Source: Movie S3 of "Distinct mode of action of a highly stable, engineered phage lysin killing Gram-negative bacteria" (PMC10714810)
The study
The authors examine how 1D10, an engineered lysin, acts on the Gram-negative bacterium Acinetobacter baumannii. 1D10 joins four modules: the outer membrane permeabilizing peptide cecropin A (CecA), a short linker, a cell wall-binding domain and an enzymatic domain that degrades peptidoglycan. They compare it with CecA alone and with a truncated version, at high or low turgor pressure inside the cells.

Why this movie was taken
It shows the peptide CecA alone, without the other modules, at the same molar concentration as the lysin (2 µM). A. baumannii strain RUH134 was washed in dilute buffer (20 mM HEPES-NaOH, pH 7.4), mixed with CecA immediately before the experiment started, and placed on an agar pad made with that buffer, giving high turgor pressure. Single panel, phase contrast, no fluorescent marker. The printed clock runs from 2 to 12 min over 21 frames (about 30 s apart, inferred). Scale bar 5 µm.

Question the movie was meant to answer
What, if anything, changes in the shape and phase-contrast appearance of the cells during exposure to CecA alone, and when?

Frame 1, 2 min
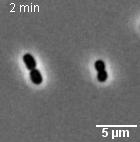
Two constricted pairs of *Acinetobacter baumannii* still hold dense contents inside intact-looking, turgid envelopes about two minutes into CecA exposure. Each short rod has an inner membrane enclosing the crowded cytoplasm, a thin peptidoglycan wall and an outer membrane rich in lipooligosaccharide. In dilute buffer, water is drawn toward the solute-rich cytoplasm, and the wall bears the resulting turgor, probably with help from the outer membrane, which is load-bearing in *E. coli* [PMC10469335].

CecA is a cationic, amphipathic peptide. Cecropins are known to bind the anionic outer surface and disrupt membranes, but CecA has no enzymatic domain to cut peptidoglycan. The experiment therefore asks what membrane attack alone does under high turgor. Wall failure should let cells bulge, round up or burst, whereas an inner membrane leak could dissipate turgor and drain solutes and protein, making cells shrink or turn paler.

Neither is evident yet: all four cell bodies are phase-dark, reporting a high dry mass, with smooth outlines and rounded poles. The longer pair, about 4.0 µm, narrows to roughly half its width at the division site, so its daughters are late in division or just separated. The shorter pair, about 2.7 µm, narrows only to some three quarters, so its two halves may still share one cytoplasm. The narrowing is division, not damage. Parts of the interiors are saturated black, and there is no frame before peptide, so subtle earlier effects, including outer membrane permeabilization, cannot be excluded.

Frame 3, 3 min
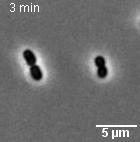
All four cells keep their shape and dense contents up to the three-minute point of CecA exposure, so the load-bearing envelope is holding against turgor. Each pair keeps its length, width and division constriction to within about 1%, with no bulge, rounding or burst. Both pairs shift together by the same amount, which is drift of the field and not motility.

The interiors of all four cells look very slightly less dark than in the first frame. The change is equal in both pairs and goes with a small softening of the edges, so it is probably focus or exposure. It is not evidence that any cell has begun to leak.

Unchanged shape does not mean that the peptide is inactive. Cecropins can permeabilize membranes to ions and small molecules, and even some protein can escape before phase contrast shows it: *E. coli* cells under osmotic shock can lose a small cytoplasmic protein and stay phase-dark [PMC3869158]. What these frames do argue against is rapid wall failure, as expected for a peptide without a peptidoglycan-cutting domain.

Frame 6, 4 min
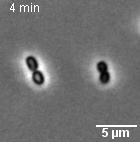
CecA alone is now changing the longer pair, which contracts abruptly just after 3 min and then gains pale centres inside a dark rim. Its length falls by about 8%, from 4.0 to 3.7 µm, half of that within the first half minute while the interiors are still mostly dark. The widths of the cell bodies hardly change, but the waist at the division site tightens clearly. Shrinkage leading paling fits an inner membrane leak: ions escape, turgor falls, and the stretched wall relaxes mainly along its length. In *E. coli*, cecropin A is known to shrink cells abruptly as the outer and inner membranes become permeable to protein almost together [PMC13420454].

One daughter leads and becomes much paler than its sister, so their cytoplasms are probably already separate and permeabilized unequally. The shorter pair keeps its length and stays dark, with only slight lightening that focus could explain.

The leading daughter's centre now looks at least as bright as the surrounding pad, and the halo brightens slightly. Simple loss of mass would bring a cell toward the pad's brightness but not past it, so condensed contents reversing phase contrast, or light spread inward from the rim and halo, may add to the effect. A general focus change would not shorten one pair and spare the other. Nothing bulges or bursts.

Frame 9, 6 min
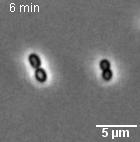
CecA's effect has now reached the shorter pair, which repeats the longer pair's change about two minutes later. It stays full length and mostly dark until about 5 min, then shortens by some 5% within a minute, most of it in one half-minute step, and its halo brightens slightly. Again contraction leads and paling follows. Such staggered onset on one pad argues against a focus change and probably reflects when each cell's inner membrane yields. The pair that went first is the more deeply constricted one. In *E. coli* attacked by the related-acting peptide LL-37, septating cells tend to be permeabilized earlier [PMC5509375], but two pairs cannot establish that here.

The shorter pair's two halves pale almost together, one only slightly ahead, unlike the daughters of the longer pair. This would fit a cytoplasm still shared through the shallow constriction, or simply two similar compartments.

The longer pair has nearly stabilised: its length, dark rims and unequal pale centres barely change. So its visible response was a rapid step and not a long drain. The plateau could mean a shrunken, condensed cytoplasm, or a brief partial loss of contents that has stopped; phase contrast cannot choose. All four cells keep their outlines, without bulging or bursting.

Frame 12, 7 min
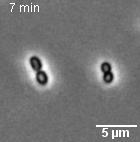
The shorter pair is still moving through the response to CecA that the longer pair completed minutes earlier. Both halves develop clearer pale centres within dark rims, in near step with each other, and both now look paler inside than the longer pair's darker daughter. The pair shortens by about another 2%, so most of its shrinkage came before most of its paling. The longer pair showed the same order. A likely sequence is that ion loss and wall relaxation come first, followed by slower rearrangement or partial loss of cytoplasm, but phase contrast cannot separate these last two.

The longer pair holds its length and outline, and its leading daughter becomes no paler, extending the plateau. Its sister remains darker after several minutes, although she responded early, so cells probably differ in how much their contents changed and not only in when the change began.

No cell bulges, rounds up or bursts. This is expected if CecA leaves peptidoglycan uncut, but once turgor has fallen little force remains to reveal a weakened wall.

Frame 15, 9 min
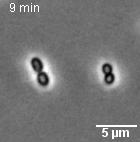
CecA's visible effect has largely run its course in both pairs by 9 min. The shorter pair pales a little further and then levels off, with its shortened length and its constriction held; both its halves now have pale centres about as bright as the pad, inside dark rims. In the longer pair, the leading daughter keeps her pale centre and her sister stays only modestly paled and does not catch up. A brief lightening of interiors and softening of edges around 8 min affects both pairs together and mostly reverses, as a small focus shift would.

The steady lengths suggest that the walls have relaxed close to their unstretched size. No cell re-expands or darkens, so there is no sign of turgor recovery, which would require a sealed, energised inner membrane; whether these cells are dead cannot be read from phase contrast. The persistent rims and halos also give no sign of a continuing large loss of macromolecules, although slow leakage could go undetected. The cells keep their short-rod outlines without bulging or bursting, as expected if the wall is uncut and no longer under much tension.

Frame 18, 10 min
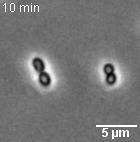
All four cells stay in the state they reached earlier, with no further visible response to CecA through the tenth minute. Both pairs keep their lengths and constrictions, and their shared displacement is field drift. Any small differences in rim darkness are no larger than the variation between neighbouring time points.

The longer pair's unequal daughters also persist: one has a clear pale centre, while its sister is only modestly paled. This lasting difference suggests separate cytoplasms that settled at different end states, perhaps through unequal leakage or condensation. The shorter pair's two halves, by contrast, have ended up nearly alike.

The plateau argues against substantial continuing mass loss, but it does not say which process stopped. A condensed cytoplasm that kept most of its mass and a brief partial leak that then ended could look the same. Either way, the cells keep their outlines several minutes after the membranes probably failed, as expected if CecA leaves peptidoglycan uncut.

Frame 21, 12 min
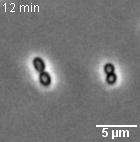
The four cells end the movie in the state they had reached by about 9 min, with no second phase of damage from CecA up to 12 min. Both pairs keep their lengths, outlines and constrictions, the longer pair's daughters remain unequally pale, and small changes in rim and centre contrast are no larger than flicker or the slight softening of focus.

Over the whole movie, CecA alone produced a limited, staggered response. The longer pair shortened by about 8% (4.0 to 3.7 µm) and the shorter by about 6% (2.7 to 2.55 µm), each in a step of a minute or two that began before most of the paling, with no bulging, rounding or bursting. This fits an inner membrane leak that releases turgor while the wall stays whole enough to keep the cells' shape. The intact outlines do not prove an undamaged wall, because a depressurised cell could keep its shape even with some wall damage.

Membrane leakage remains an inference: without a permeability dye or untreated cells here, phase contrast shows neither the leak itself nor whether the cells are dead.

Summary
*A. baumannii* holds its turgor with a thin peptidoglycan wall and an outer membrane around a crowded cytoplasm. CecA attacks membranes but cannot cut peptidoglycan. Up to 3 min, four cell bodies in two constricted pairs were phase-dark and unchanged. Just after 3 min the longer pair contracted abruptly, losing about 8% of its length by the end of the fourth minute (4.0 to 3.7 µm), and pale centres formed within dark rims, one daughter far more strongly than its sister. The shorter pair stayed dark and full length until about 5 min, then followed, shortening by about 6% by 7 min and paling until about 9 min. From then to 12 min nothing further developed. No cell bulged, rounded up or burst.

The most likely sequence is that CecA permeabilizes the inner membrane, ions escape, turgor falls, and the stretched wall relaxes around a condensed or partly depleted cytoplasm. The leak and the turgor loss are inferred. In *E. coli*, cecropin A shrinks cells abruptly as both membranes become permeable to protein [PMC13420454], but this movie does not measure that.

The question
CecA changes appearance much more than shape. Shortening is modest, lengthwise and step-like, and it starts before most of the paling. It begins between 3 and 3.5 min in the longer pair and between 5 and 5.5 min in the shorter. The end state, from about 9 min, keeps rod outlines and constrictions, with the longer pair's daughters unequally pale.

The movie answers what changes and when clearly for these four cell bodies, but only partly for the population. In the companion movie of CecA in human serum, meant to give low turgor, cells also paled at staggered times without bulging, but they shortened by only about 1–3%. That fits a contraction driven by turgor loss, although serum differs in other ways. With the whole lysin in dilute buffer, the companion movie does show local outgrowths on the cells, so such bulges would have been visible here. Leakage and cell death remain unmeasured without a permeability dye, and there are no untreated cells.

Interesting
1. The pairs responded two minutes apart on the same pad, and the more deeply constricted pair went first. Onset may depend on bound peptide, or on the division site: septating *E. coli* tend to be permeabilized earlier by another peptide, LL-37 [PMC5509375]. The delay is clear, its cause a guess from two pairs. Labelled CecA with a membrane-impermeant DNA dye, followed in many cells scored for constriction, could test this.

2. The longer pair's daughters stayed unequally pale from 4 to 12 min, while the two halves of the shallowly constricted shorter pair paled almost together. Closed versus still shared cytoplasms would explain both. I am fairly sure of the difference, less sure of its cause; unequal tilt or focus could contribute. Photobleaching cytoplasmic GFP in one half of each pair would test it, with a focus series as control.

3. Paling stopped while dark rims and halos persisted, and the palest centres looked brighter than the pad. Mass loss alone should not go past the pad's brightness, so phase reversal by condensed contents, or light spread from the rims and halo, must contribute. Partial leakage could still accompany either. Quantitative phase imaging of dry mass with cytoplasmic GFP would separate these, and an osmotic-shrinkage control would show what condensation alone looks like.

